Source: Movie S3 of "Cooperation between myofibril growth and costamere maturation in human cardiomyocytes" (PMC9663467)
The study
The authors use cardiomyocytes derived from human induced pluripotent stem cells (ACTN2-mEGFP WTC line) to study costameres and myofibrils, including on polyacrylamide gels of 10 or 40 kPa.

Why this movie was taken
It is an example of the traction force microscopy readout. A single cell sat on a gel containing fluorescent microbeads; bead motion was filmed about 48 h after seeding and converted by MATLAB software into a map. The frames are this computed map, not a direct image of the cell. Colour presumably runs from dark blue (low) through cyan and yellow to orange or red (high); no colour bar is shown. The white line is presumably the cell outline, but this is not stated. Single panel; printed clock 0.00 to 2.55 s, 52 frames, about 0.05 s apart (the methods give 18 fps for bead videos). Gel stiffness for this cell and spatial scale are not given.

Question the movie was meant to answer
How is the contractile energy generated by one cardiomyocyte distributed in space, and how does it vary over time?

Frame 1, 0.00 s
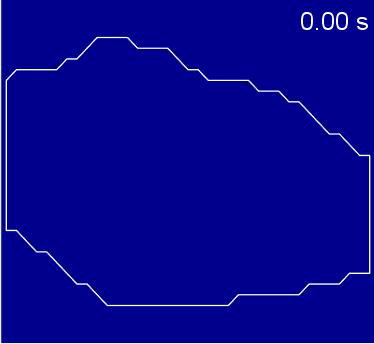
A single human iPSC-derived cardiomyocyte is adhering to a soft polyacrylamide gel, about two days after seeding. In cardiomyocytes generally, an action potential admits calcium, the sarcoplasmic reticulum releases more, and calcium binding to troponin lets myosin pull on actin. Sarcomeres joined in series at their α-actinin-2 Z-discs then shorten the myofibrils, and costameres and other integrin-based adhesions pass this pull through the membrane to the gel. The elastic gel stores the work as strain and returns it as calcium is pumped away and the cell relaxes. Local energy therefore depends on both force and gel displacement, so it should concentrate where well-anchored myofibrils pull hardest. The experiment asks where those sites are and how they rise and fall through a beat.

At 0.00 s the cell is probably in diastole, between beats: the computed map sits uniformly at its lowest level inside and outside the presumed cell boundary, so no adhesion site is yet deforming the gel measurably. If this frame served as the zero-displacement reference, though, it would look empty by construction, and any steady resting tension would be subtracted. The map thus supports no beat-related contraction yet, but cannot show that the cell is tension-free.

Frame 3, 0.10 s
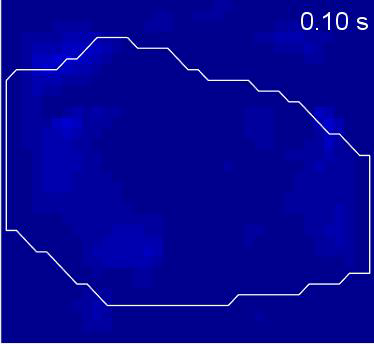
The cardiomyocyte is at rest at 0.05 s and has probably begun to pull by 0.10 s. At 0.05 s a weak patch inside one end of the cell and an isolated hot spot appear, then fade within about 0.05 s. In human iPSC-derived cardiomyocytes, a calcium-driven twitch usually rises over roughly 0.1 s or more, and an elastic gel spreads a local pull to its surroundings, so the single-point spike is more likely a bead-tracking error than an adhesion being loaded.

By 0.10 s, faint energy lies near both ends of the cell. On this map alone it could be noise or slight gel drift, since similar weak values lie beyond the outline. In the paired bead recording, however, gel beads under both ends have moved inward by about the same amount while those under the middle have not, which drift could not do. Myofibrils shortening between anchored ends would load both this way, since the forces must balance. Stored energy scales roughly with force squared, so the first pull barely registers as energy. The noise at 0.05 s also makes it likely that the blank 0.00 s map was the zero-displacement reference.

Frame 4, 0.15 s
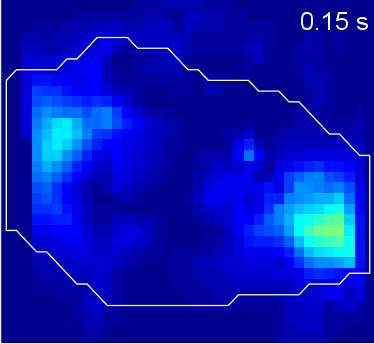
The cardiomyocyte is now clearly in a twitch: within about 0.05 s its two opposite ends load the gel together, while the region between them stays near baseline. Calcium has probably reached myofibrils across the cell almost at once, and their shortening now pulls both sets of end adhesions inward. Unlike the flicker at 0.05 s, these are broad, graded patches inside the presumed outline, as expected when an elastic gel is truly strained. The quiet middle need not be inactive, since sarcomeres in series pass tension along to their anchors and the gel there moves little.

One end already shows a higher maximum and a larger strongly loaded area than the other. That does not make it the stronger half of the cell: opposing forces must balance, and beads in the paired recording move inward almost equally under both ends. The abrupt outer edges of both patches may be analysis limits, so part of the weaker-looking end's load could simply fall outside the map, and exact anchor positions are uncertain. The faint paired energy at 0.10 s was probably the start of this same pull.

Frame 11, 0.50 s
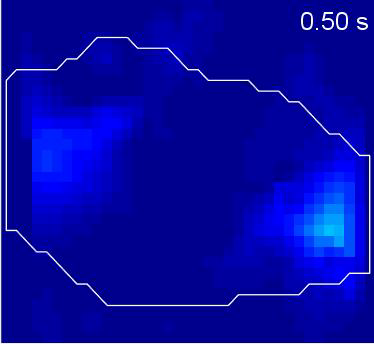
The cardiomyocyte has completed its contraction and is now well into relaxation. Energy at both ends climbs to a peak near 0.25 s, roughly 0.15 s after the first hint of a pull, then declines more slowly, reaching about half by 0.35 to 0.40 s and about a sixth by 0.50 s. The slower fall probably reflects calcium being returned to the sarcoplasmic reticulum by SERCA, which is functional in these cells (PMC3069979), and exported by Na⁺/Ca²⁺ exchange, so cross-bridges detach gradually while the recoiling gel helps re-lengthen the sarcomeres. In a linear elastic gel, stored energy scales with force squared, so the force still held is larger than the faint residue suggests: gel beads under both ends keep about half their peak displacement in the paired recording.

The two ends rise and unload nearly together and the middle stays quiet even at peak. That fits in-series myofibrils anchored at both ends, although any balanced inward pull leaves a still zone in the middle. Loading and unloading pass through the same end regions, suggesting the adhesions held. The more strongly loaded end mostly keeps its lead, but the hollow it shows at 0.20 s is probably a tracking failure, since it fills by the next frame and beads there move inward without interruption.

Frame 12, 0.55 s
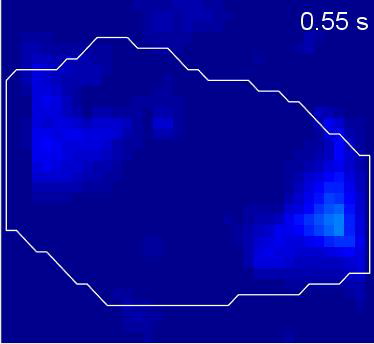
The cardiomyocyte is still relaxing, and both ends give back more of the gel's stored energy. The more strongly loaded end keeps its maximum at nearly the same site, only dimmer, so the same adhesions are probably easing their pull rather than letting go. The opposite end sinks to a diffuse patch barely above the background. Because energy falls roughly with the square of force, a loss of just over a third of the remaining energy in this step implies only about half that fractional drop in tension. Beads in the paired recording agree, recoiling by about a sixth and still holding about 40% of their peak displacement, as expected while cross-bridges detach and cytosolic calcium is being cleared.

The lead of one end does not mean that half relaxes later, since beads under the two ends are still displaced almost equally. The end with the lower energy reading simply reaches the noise floor sooner. The weaker patch also seems to extend along the cell edge and a faint spot appears inward of it, but similar values flicker outside the outline, so I would not read either as new loading.

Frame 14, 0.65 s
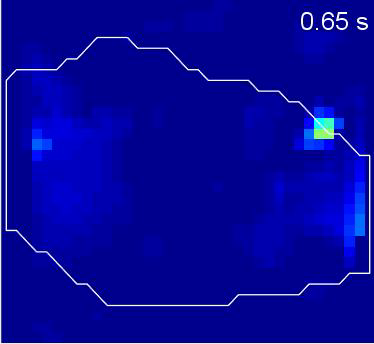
The cardiomyocyte has returned most of the gel's stored energy but has not finished relaxing. By 0.60 s, about 0.35 s after peak, the more strongly loaded end has lost its distinct maximum and both ends hold only diffuse residues near the noise level. Small forces store very little energy in the gel, and in the paired recording the beads under both ends remain displaced inward by about a third of their peak. Their opposite directions rule out simple drift, so some cross-bridges probably still bear force while the sarcomeres re-lengthen.

At 0.65 s a compact hot spot appears on the presumed cell edge beside the formerly stronger end, with a narrow strip along that end's margin. Neither looks like a new contraction: the former main site stays low, and the opposite end gains only a tiny spot rather than the broad, balancing load seen during the twitch. The beads beside the hot spot show no matching jump, so an adhesion slipping or being tugged is unlikely and a bead-tracking error is the probable cause.

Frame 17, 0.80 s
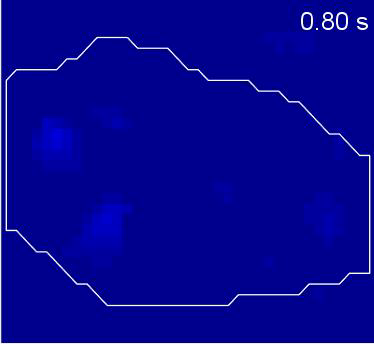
The cardiomyocyte is in the slow tail of relaxation, close to rest about 0.55 s after peak contraction. The edge hot spot and margin strip of 0.65 s are gone by 0.70 s, with nothing at those sites in the frames that follow. That supports a tracking error: an adhesion that had slipped or was being tugged should have left a lasting local change or a broader balancing load.

What persists is a faint haze that stays mostly near the two ends, shrinking at the formerly stronger end and breaking into shifting patches at the other. The individual patches change shape from frame to frame and are within the noise, but a small inward pull beneath them is real: beads under both ends in the paired recording are still displaced by about a quarter of their peak at 0.70 s and about 15% at 0.80 s. That corresponds to only a few percent of the peak energy, which is why the map looks almost empty. Slow cross-bridge detachment as calcium falls is the likely cause, although slow recoil of the gel cannot be separated from it. The lead of one end has disappeared, as expected once active pull no longer dominates the map. Meanwhile, the sarcoplasmic reticulum is probably refilling with calcium for the next beat.

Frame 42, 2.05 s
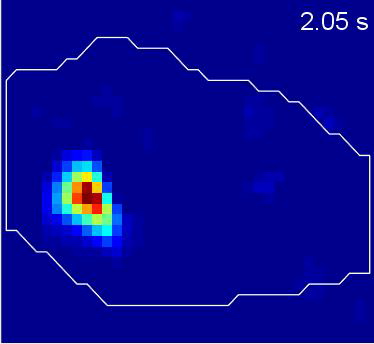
The cardiomyocyte finishes relaxing and then completes a second whole-cell contraction in this interval. After a quiet period, both ends load the gel together at 1.25 s, 1.10 s after the first clear loading. Energy peaks at 1.35 to 1.40 s, falls to half by 1.50 s and to a faint residue by 1.75 s. Calcium has probably activated myofibrils across the cell again, because the same two end regions are strained while the middle stays low, suggesting that their adhesions held. Gel beads in the paired recording move inward as far as in the first beat, so contractile force is about unchanged. The formerly weaker end has the higher maximum at 1.35 s, but the other end shows a patchy loss there that its beads do not share, so this brief change of lead is probably a tracking fault. As the beat fades, the formerly stronger end keeps visible energy longest, although its beads recoil in step with the other end's.

By 2.05 s the cell has relaxed again, yet energy is intense in one compact region inside the formerly weaker end, while the opposite end stays near the noise floor. A contraction should load both ends, since the cell's pulls must balance, and beads there are displaced by only about a tenth or less of a twitch's peak. The site also shows nothing at 2.00 s. A tracking error is the best reading, rather than a local contraction.

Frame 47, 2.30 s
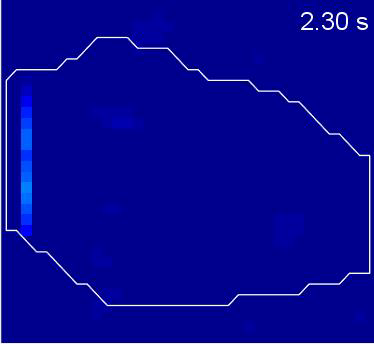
The cardiomyocyte remains in diastole between its second and third beats, with no whole-cell loading on the energy map through 2.30 s. The intense region of 2.05 s is gone by 2.10 s without loading the opposite end, whereas in both earlier beats energy took more than 0.3 s to fade from its peak. Calcium clearance and cross-bridge detachment should not release so much force within one frame, which further supports a bead-tracking error.

Afterwards both ends show only shifting haze, plus a compact interior spot at 2.20 s that has nearly faded by 2.25 s. At 2.30 s a strip one grid element wide lines the margin of the formerly weaker end. Adhesions pulling there should strain the gel on either side and be balanced elsewhere, yet neither appears, so an analysis-edge error is likelier than twitch onset. The sarcomeres are probably relaxed, awaiting the next action potential. In the paired recording the beads under both ends do shift inward at 2.30 s, but by less than a tenth of their earlier peak displacement, so the cell may be on the verge of contracting.

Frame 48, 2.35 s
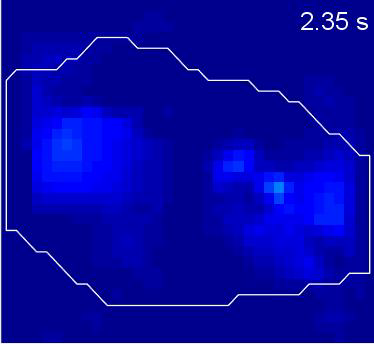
The cardiomyocyte has started its third contraction: within about 0.05 s of near-baseline energy, both ends load the gel together while the middle stays low. This repeats the pattern at 0.15 and 1.25 s and meets the balance test that the 2.05 s spot failed, so calcium has probably again activated myofibrils across the cell. Loading returns to the same two end regions, and beads under both ends move inward about equally, suggesting that their adhesions stayed attached between beats.

The formerly weaker end carries a broad, smoothly graded patch, whereas the other shows a patch near its margin plus two compact spots farther inward. Those spots could be separate adhesions engaging early, but tracking errors are equally plausible until they persist. The strip of 2.30 s has vanished and the new patch cuts off abruptly beside it, favouring an analysis-edge error.

The three onsets are 1.10 s apart each time, to within a frame. The cell is therefore beating regularly at about 0.9 Hz, or roughly 55 beats per minute. Its own pacemaker activity could set this rhythm, and so could external pacing; the movie does not say which.

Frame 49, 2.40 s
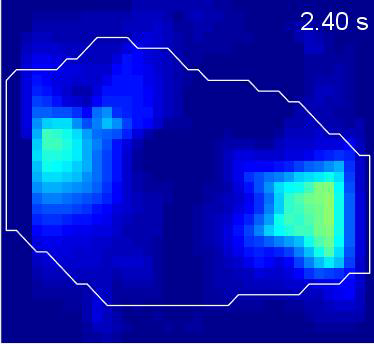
The cardiomyocyte is in the steep rising phase of its third contraction: within 0.05 s both ends go from weak to strong energy together, while the middle stays near baseline. More cross-bridges are probably attaching as calcium spreads along the thin filaments. Because stored energy scales roughly with force squared, tension has risen less steeply than the map suggests: bead displacement in the paired recording about doubles while energy rises nearly fourfold.

The formerly stronger end has regained its lead, with its highest energy in a band along the outer side and a fall-off inward. A similar lead held through most of the two earlier beats, so it is probably a lasting feature of this map rather than chance in one twitch. Since the beads under both ends move almost equally, an analysis cut-off near the other end may contribute to it as much as the arrangement of adhesions and myofibrils. The other end's maximum now sits slightly closer to its margin, as expected if terminal anchors carry most of the pull.

Of the two inward spots at 2.35 s, the innermost has vanished despite rising load, favouring tracking error; the other has merged into the broad patch and cannot be judged. A new small spot beside the weaker patch needs the same caution.

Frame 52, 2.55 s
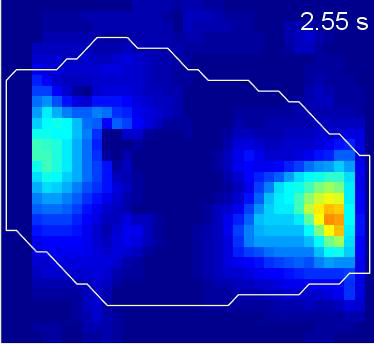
The cardiomyocyte reaches the peak of its third contraction around 2.45 to 2.50 s, about 0.10 to 0.15 s after onset, and has probably just begun to relax. By 2.55 s both ends store less energy than at their maxima, and beads under both ends have started to recoil, as expected when calcium removal lets cross-bridge detachment outpace attachment. Peak bead displacement is about a tenth smaller than in the first two beats, so this twitch may be slightly weaker, although one beat cannot show a trend.

The more strongly loaded end appears to lose its centre at 2.45 s, then shows its highest energy at 2.50 s. The opposite end is at its own maximum during that gap and the beads under the hollow stay displaced inward, so balancing force was still present; adhesions letting go is therefore unlikely. Similar losses appeared there at 0.20 and 1.35 s, so bead tracking may fail when this region is strongly displaced. The gap also means the ends' different peak times do not prove a delay.

Across all three recorded beats, contractile energy concentrates at the same two ends with a quiet middle, consistent with myofibrils pulling in series on stable terminal adhesions. The recording stops before relaxation can be followed.

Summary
In cardiomyocytes generally, calcium release lets myosin shorten sarcomeres, and costameres and other integrin adhesions pass that pull to the substrate. Here the elastic gel stores the work as strain and returns it as the cell relaxes. The cell starts near rest, although the blank map at 0.00 s is probably the zero-displacement reference. It then beats three times: both ends load the gel together from 0.15, 1.25 and 2.35 s, 1.10 s apart, or about 55 beats per minute. Energy peaks near 0.25, 1.35 to 1.40 and 2.45 to 2.50 s. In the first two beats it halves within about 0.15 s and fades to near noise over roughly 0.35 s; the third is cut off as it starts to relax. Gel beads in the paired recording recoil more slowly, reaching rest about 0.75 s after the first peak. The middle stays low, and the same ends load each time, so their adhesions probably held. Brief isolated signals, including those at 0.65, 2.05 and 2.30 s, lack a balancing load and are probably tracking or analysis errors.

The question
The movie answers the question for one cell. This cardiomyocyte concentrates contractile energy at two opposite ends, one usually more intense, and stores little beneath the middle. Energy rises within about 0.1 to 0.15 s, falls more slowly, and repeats regularly over two complete beats and the start of a third. The values follow roughly the square of those in the force map with the same outline and clock, which supports reading them as energy. There is still no colour scale, and the maps cut off abruptly near the margins. Exact anchor sites and absolute energy therefore remain unknown, and one cell cannot establish a general rule.

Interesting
First, the same end leads through most of all three beats. Tighter adhesion clustering is not supported, because at the first peak that end has about twice the strongly loaded area as well as a higher maximum. Beads under both ends move almost equally, and the map seems to cut through the other end's strained zone, so analysis limits may create much of the lead. I am fairly sure of the repeat, less sure of the cause. A wider traction field with vinculin images would test it.

Second, the two loaded regions lie along the cell's long axis with a quiet middle. A companion movie of what is probably the same cell shows striated myofibrils crossing the middle toward both ends, so sarcomeres in series could transmit tension between terminal anchors. Any balanced inward pull also leaves a still zone in the middle, so weak central adhesion remains possible. My confidence is moderate. Cutting myofibrils mid-cell by laser would show whether the middle carries tension.

Third, energy falls more slowly than it rises, and a small inward pull outlasts the visible energy: at 0.80 s beads are still displaced by about 15% of their peak. Calcium clearance may limit relaxation; SERCA is functional in such cells (PMC3069979). Slow cross-bridge detachment or gel recoil could also contribute. I trust the slow fall, less its cause. Simultaneous calcium imaging, partial SERCA inhibition and a mechanical test of the gel's own recoil would separate these.

